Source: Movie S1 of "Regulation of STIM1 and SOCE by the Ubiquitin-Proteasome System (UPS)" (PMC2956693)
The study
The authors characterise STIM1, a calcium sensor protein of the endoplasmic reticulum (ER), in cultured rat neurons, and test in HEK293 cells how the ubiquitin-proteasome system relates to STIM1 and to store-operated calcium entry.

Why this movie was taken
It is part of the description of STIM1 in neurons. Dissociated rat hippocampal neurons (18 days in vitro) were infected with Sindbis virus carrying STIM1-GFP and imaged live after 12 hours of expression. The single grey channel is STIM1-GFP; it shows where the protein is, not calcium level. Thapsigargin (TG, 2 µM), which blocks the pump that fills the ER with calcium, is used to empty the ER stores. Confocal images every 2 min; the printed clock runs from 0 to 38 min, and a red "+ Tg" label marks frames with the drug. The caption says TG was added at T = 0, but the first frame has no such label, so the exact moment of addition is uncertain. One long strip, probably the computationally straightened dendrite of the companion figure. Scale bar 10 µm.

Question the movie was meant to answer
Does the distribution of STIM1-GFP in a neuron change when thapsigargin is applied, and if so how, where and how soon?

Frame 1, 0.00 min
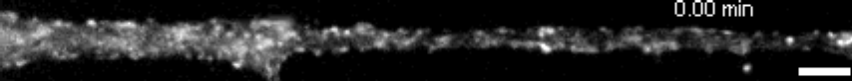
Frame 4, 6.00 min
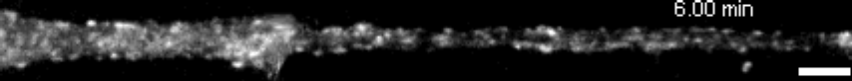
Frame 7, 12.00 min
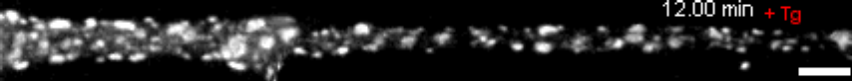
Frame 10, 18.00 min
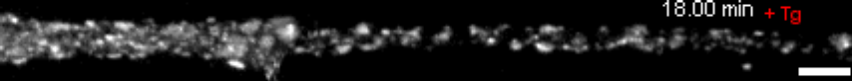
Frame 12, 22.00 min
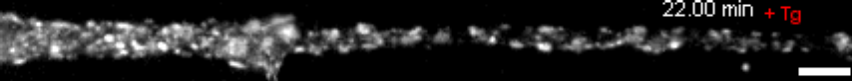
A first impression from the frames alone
STIM1 regroups in one near-synchronous, switch-like step along the whole visible length. Frames: STIM1-GFP is only slightly sharper at 10 min, yet at 12 min large clusters are present in both the wide and thin parts, and 14-16 min add little. No wave from one end is visible. Known: STIM1 oligomerisation is cooperative in non-neuronal cells. Inference: the connected dendritic ER may cross a low-calcium threshold nearly everywhere within one 2 min interval, despite different calibre and surface-to-volume ratio. Bath-wide drug arrival, or a spreading front too fast for this sampling, could look the same.

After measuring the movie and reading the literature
Calcium sensor clusters along the dendrite almost together
In one nerve cell given a drug that empties its internal calcium store, the sensor STIM1 gathered into clusters along the whole visible branch within about four minutes of the drug label, with no front slow enough to be seen, but an ordinary smooth process imaged every two minutes explains this as well as a switch would.

What cannot be tested comes first: there is one cell and one movie, no ER calcium signal, no separate vehicle movie, and one frame every 2 min. The threshold mechanism is therefore undecided.

Thapsigargin blocks the pump that fills the ER, so calcium leaks out and STIM1 is expected to leave its diffuse ER distribution and cluster. The first reader saw this between 10 and 12 min along the whole strip and called it a near-synchronous, switch-like step.

The step is real. In 21 windows, none is past half of its 14 min pattern at 10 min and 20 are at 12 min; the mean goes from 0.16 to 0.83. Bright pixels gain while dim ones lose, so protein moved. Drift is negligible and no frame repeats. Blurring the 12 min frame does not give the 10 min frame. Outlines, fine texture and total light rise slightly at the same moment, so a small focus or clipping contribution remains possible.

It is also nearly simultaneous. Wide and thin parts reach 0.81 and 0.84 at 12 min, and position predicts nothing. The tests had power: artificial end-to-end fronts of 2 min or more are recovered and 1 min is borderline; a wide/thin delay of 1 min is recovered and 0.5 min is missed. 'No wave' thus means none slower than about 1-2 min over 168 um.

'Switch-like' is not established. The change has begun by 10 min in 19 of 21 windows, 17% of 87 clusters are past half by then and 18% are not by 12 min. An exponential with a 1.2 min time constant fits as well as a sigmoid. Nor is the state fixed: after a sudden dimming at 18 min the pattern is largely lost in the wide shaft, then partly returns; biology or imaging was not resolved.

The likeliest account is plain: the drug is in the bath and reaches the whole branch directly, so no signal must travel inside it. This is inferred.

Figure S1 shows the same dendrite with the drug arrow between 8 and 12 min, which settles the ambiguous caption: the early frames precede the drug. The paper calls the clustering rapid in soma and dendrites and, where read, does not measure synchrony; Figures 1-4 and S3 do not time it. TG-induced STIM1 clusters are known in rat neurons and fibroblasts. What is added is a bound on spread in one dendrite. Low interest.

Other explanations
1) Cooperative low-calcium threshold crossed nearly everywhere at once. For: small start, then a large step; cooperativity is accepted elsewhere (general knowledge, not checked in a paper opened here). Against: exponential and ramp fit as well; 17% of 87 clusters are past half by 10 min and 18% are not by 12. It needs calcium imaging and faster frames, which do not exist here. It can coexist with the best explanation; about 10% that a threshold is what shapes this time course.
2) Fast front. For: under about 1 min would be missed, from the branch point under about 2 min. Against: no slope end to end or from the branch point (p=0.44). About 5%.
3) Focus or z-range step at 12 min. For: outlines widen slightly, and the dot and fine texture rise a little. Against: blur test, dim pixels lose light, start already at 10 min, same pattern at 14-16, maximum z-projection. A small contribution is possible; about 3% as the whole cause. The 18 min dimming may be technical.
4) Vehicle or handling. For: there is no separate vehicle movie. Against: the caption says vehicle then drug, and no change precedes the label. About 3%.

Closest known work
Nearest: PMC2956693 itself (opened in passages): same event, called rapid, in soma and dendrites; synchrony not measured. PMC3082561 (opened in passages): cultured rat cortical neurons, YFP-STIM1 with ORAI1 goes from dispersed to aggregated with TG, more than nine-fold more puncta; before/after counts, no onset along a dendrite in the passages seen. PMC4406124 (opened in passages): fibroblasts have a few YFP-STIM1 clusters at rest and new ones after thapsigargin; Orai1 clusters show a delay and then a rise after a reversible pump blocker; no neurons, no position axis. PMC6658532 (opened in passages): HeLa, clusters imaged 5 min after TG. PMC2887489 (not opened, abstract opening only): in acinar cells STIM1 clusters only in lateral and basal regions. Left as new: only a bound on the spread of onset in one dendrite. The 8 searches found no such measurement, which does not show that none exists.

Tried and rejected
Focus imitation by blurring frame 7: failed to give frame 6. Gradient with position, calibre or distance from the branch: none, with artificial delays recovered at 1-2 min. Slow baseline drift as the cause of the 10 min start: rejected, since 8 against 6 min shows nothing. An early pattern score shared frames between template and baseline, so it was redone. Kinetic fits could not separate switch from smooth process. Clusters arise where baseline was already brighter (local contrast 36 against 9.4+-2.3 by chance), but only half lie within 3 px of a distinct baseline peak; not pursued.

